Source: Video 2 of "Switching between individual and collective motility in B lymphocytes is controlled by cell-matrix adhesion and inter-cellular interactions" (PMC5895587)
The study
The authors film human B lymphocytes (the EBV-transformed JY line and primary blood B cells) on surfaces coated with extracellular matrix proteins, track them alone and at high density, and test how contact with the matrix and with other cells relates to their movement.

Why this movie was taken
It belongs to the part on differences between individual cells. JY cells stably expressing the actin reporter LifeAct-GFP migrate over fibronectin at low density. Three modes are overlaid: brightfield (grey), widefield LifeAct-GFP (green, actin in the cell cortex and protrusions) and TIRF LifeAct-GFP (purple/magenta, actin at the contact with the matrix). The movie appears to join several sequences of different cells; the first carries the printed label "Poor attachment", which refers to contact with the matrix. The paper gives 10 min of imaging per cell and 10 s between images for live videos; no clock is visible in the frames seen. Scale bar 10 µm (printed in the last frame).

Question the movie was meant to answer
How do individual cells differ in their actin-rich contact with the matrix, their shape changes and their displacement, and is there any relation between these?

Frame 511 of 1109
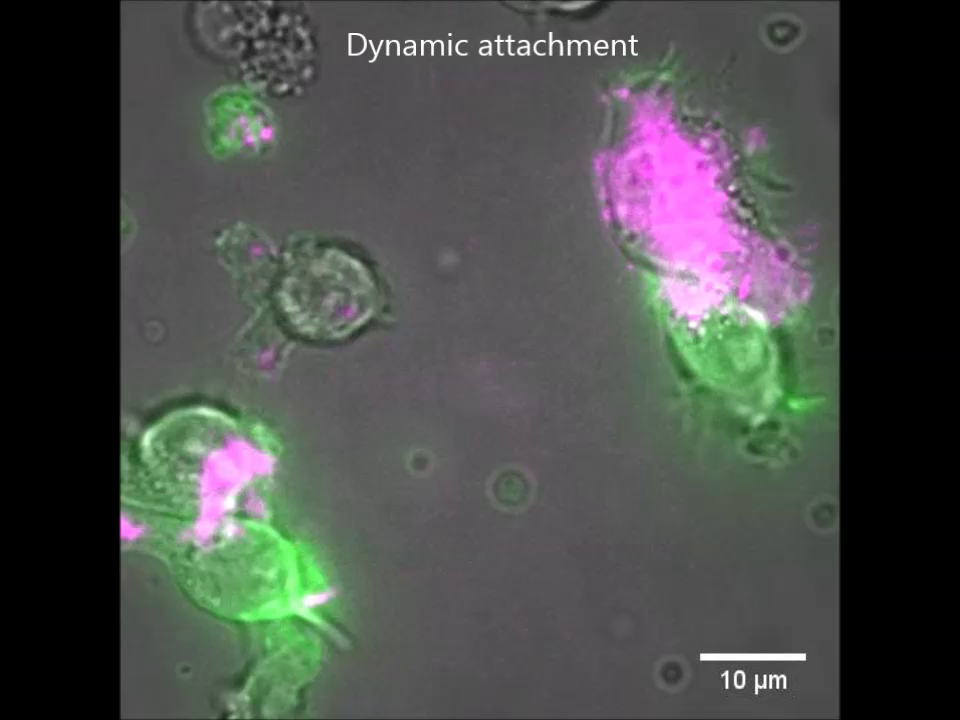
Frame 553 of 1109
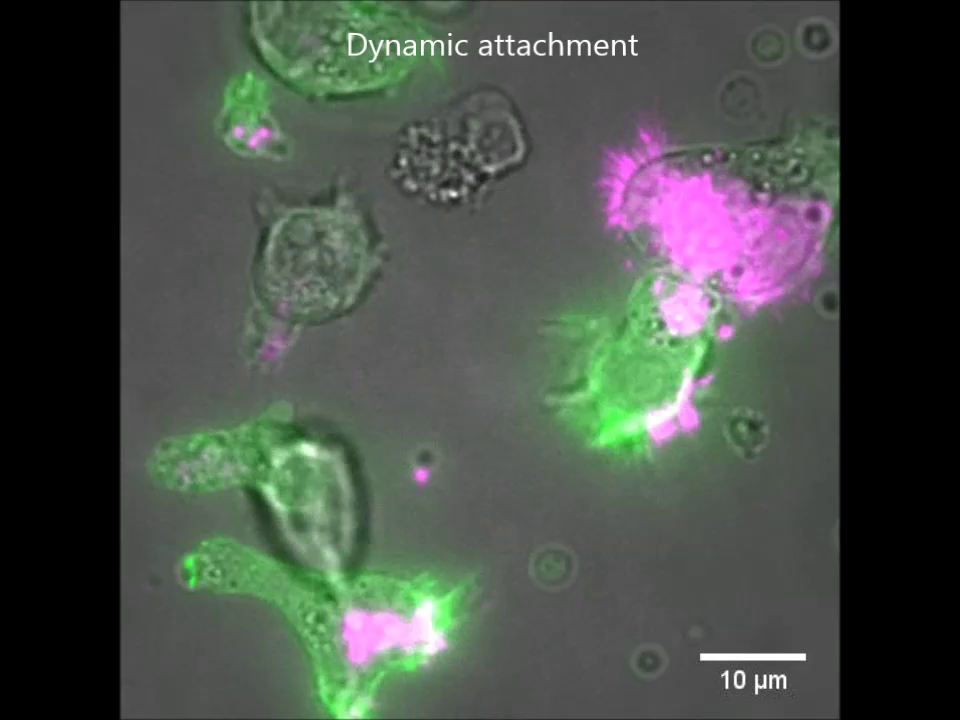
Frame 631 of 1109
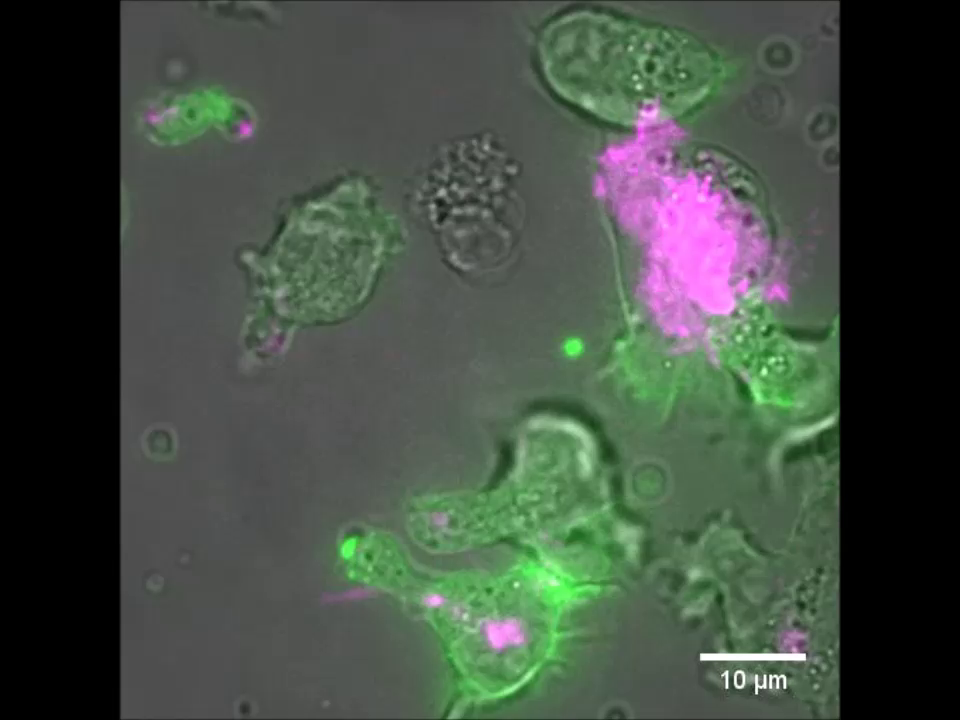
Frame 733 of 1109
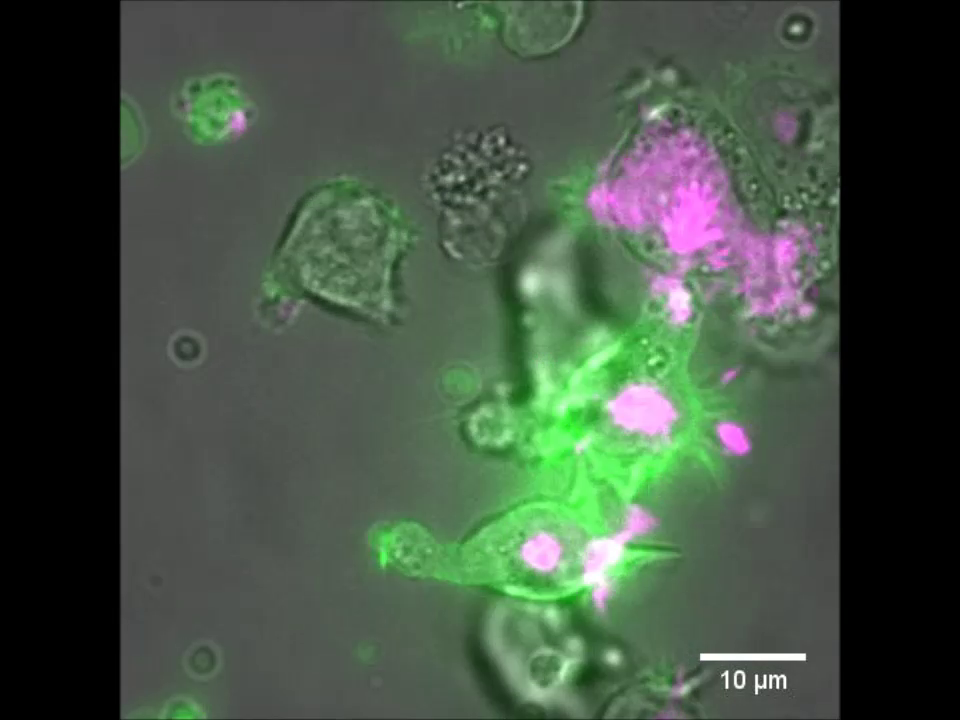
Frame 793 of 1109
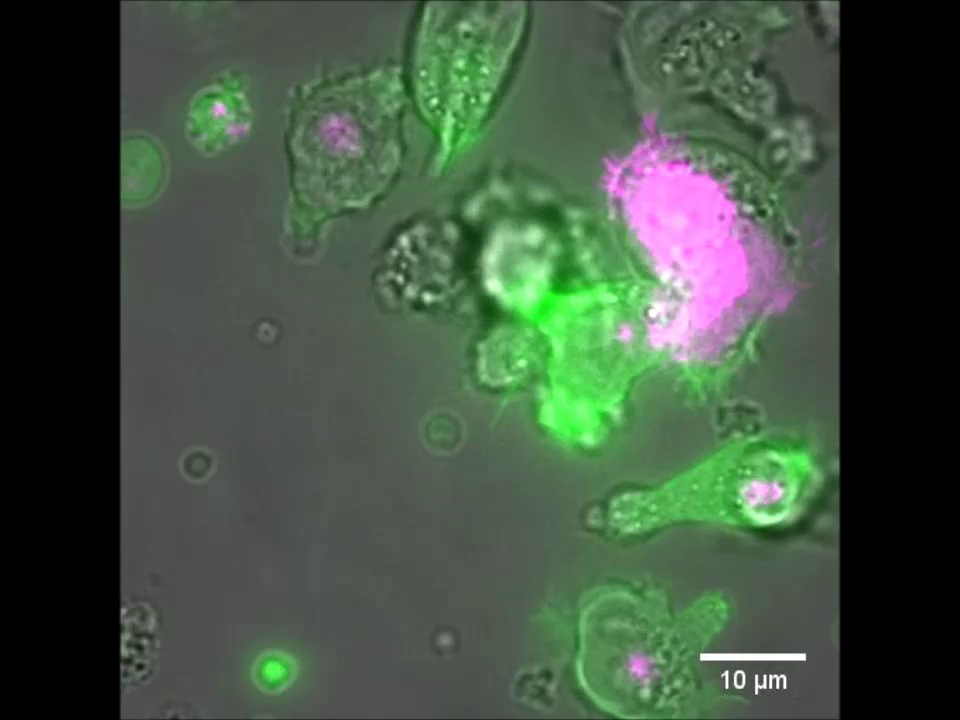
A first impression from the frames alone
A miniature LifeAct-positive body with its own shifting TIRF contacts, possibly a motile cell fragment. The notes never describe this object. By eye it is about 4-7 µm across, well below the roughly 11-12 µm of neighbouring cells. It carries several small TIRF spots that change number and position. It shrinks and elongates (594), stretches into two lobes with contacts at its ends (631), then rounds again (645 onward). It shifts a few µm but stays in the same area for about 10 min. Anucleate fragments of other cells are known to keep actin dynamics, so this may be a B-cell cytoplast or shed uropod acting without a full cell body. If so, contact formation and shape change would need little more than cortex and membrane. No nucleus is visible, but its absence is not proven. A small damaged cell or a large apoptotic body is the main alternative.

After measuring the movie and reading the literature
A tiny B-cell body pivots like a cell
In one movie, one small body with about a third of its neighbours' outline area, possibly a broken-off piece of a B cell, stretches, makes new attachments and swings around one nearly fixed attachment point for more than a minute, much as whole cells do.

What follows rests on one body in one movie. No DNA, annexin V or viability dye was used, and its birth was not filmed, so whether it is a fragment without a nucleus cannot be tested here.

The small green body in the 'Dynamic attachment' sequence is real. The sequence is continuous, 60 images at about 10 s. With one outline setting the body covers 33-54 µm2 against a whole-cell median of 153 µm2 (22 outlines).

For about the first half it behaves like a miniature amoeboid cell. A broad LifeAct-rich front lies opposite a narrow rear with a small TIRF contact. In ten images, 587-631, that contact site stays within about half a micrometre while the body swings below, right, above and left of it. The contact nearly vanishes at 617, and independent linking breaks there, so it may be two contacts in succession at one site. The body then stretches to about 13 µm, makes a contact at the far end, flattens, gathers up and stays mostly round to the end. Seven of 36 contact tracks last 5-14 images; 15 are seen in a single image and may be flicker. Net travel is only 2 µm: it pivots and remodels, and barely migrates. Passive drift is very unlikely: spots move relative to each other, and none of 21 small round outlines in the same sequence has such a spot.

The case against a normal nucleus is indirect. When stretched, the widest circle that fits is 4.3-4.9 µm; the smallest in whole cells is 6.5 µm. When round it reaches 6-6.8 µm, so a small nucleus is possible. An earlier version of the control gave lower whole-cell values where dim outlines broke up. Cut anucleate leukocyte halves mostly bleb rather than spread (PMC4552846), which also counts against an anucleate body. I give 'live fragment' about 50%, small cell 25%, apoptotic fragment 22%.

No clear repeat was found in three other movies. One S1 body on collagen IV wanders with an intermittent TIRF patch but shows no front or anchored swing; S4 gave none in sparse sampling.

The paper does not mention the body in the passages read; Fig 2D crops it out, and Figs 1, 3, 4 and S2 show whole cells. Motile fragments of dying B cells are already reported in mice (PMC7614509). What would be new is the view of contacts in such a fragment. The reader's 'little more than cortex and membrane' is not supported: the contents are unknown. A DNA dye with annexin V, and longer films that catch shedding, would decide it.

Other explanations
1. Small nucleated or damaged cell: about 25%. For: cell-like polarity, spreading rather than blebbing (contrast with), round phases that could hold a small nucleus. Against: size, narrow stretched form, no visible nuclear outline.
2. Motile fragment of an apoptotic cell, with or without condensed chromatin: about 22%. For: dying-looking cell beside it; motile dead B-cell fragments exist in vivo. Against: no sustained blebbing, outline persists. It differs from the best explanation only in the state of the parent.
3. Passive debris or drifting vesicle: about 2%. Against: swing without a touching neighbour at 607-637; spots move relative to each other; 0 of 21 small round outlines show such spots.
4. Out-of-focus process still joined to a cell: about 1%; no bridge seen.
5. Splice, duplicate or focus artefact: excluded for the continuous sequence.

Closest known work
Nearest opened: PMC7614509 (passages). Apoptotic B cells in mouse germinal centres fragment, and the fragments are motile, less than B cells, subdiffusive. Same: small moving B-cell pieces. Differs: in vivo, tracked by size, no actin or contact imaging.
PMC4552846 (passages). Human leukocytes cut by needle: anucleate halves bleb, nucleate halves extend lamellipodia. Same: fragments stay active. Differs: this body spreads and anchors, which counts somewhat against it being anucleate.
Not opened, seen as search abstracts only: PMC13419584 (motile neutrophil cytoplasts in lung); PMC13105093 (neutrophil cytoplasts); PMC7500557 (nucleus may be dispensable for polarisation and 1D/2D migration); PMC5206284 (model of lamellipodial fragments).
Left as new: a view of matrix-contact turnover and anchored swing in one small B-cell-derived body, if it is a fragment.

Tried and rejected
First segmentation merged the body with neighbours and lost it. The second still failed at 547 and 551 and included neighbours at 587 and 601. Inscribed-circle values at 547 and 551 belong to a neighbour. In a check the control outlines of dim whole cells sometimes broke up, giving circles as low as 4.0-4.2 µm and 6.0 µm for cells of 79-98 µm2; the control was repeated with stronger closing, giving a minimum of 6.5 µm, but excluding poorly closed outlines by solidity. Body angles after 637 rest on a reduced green area. Green brightness not used as actin amount: display scaling is unknown. A search for shedding in the 'Sustained' sequence found one cell whose large lobe retracted rather than detached.

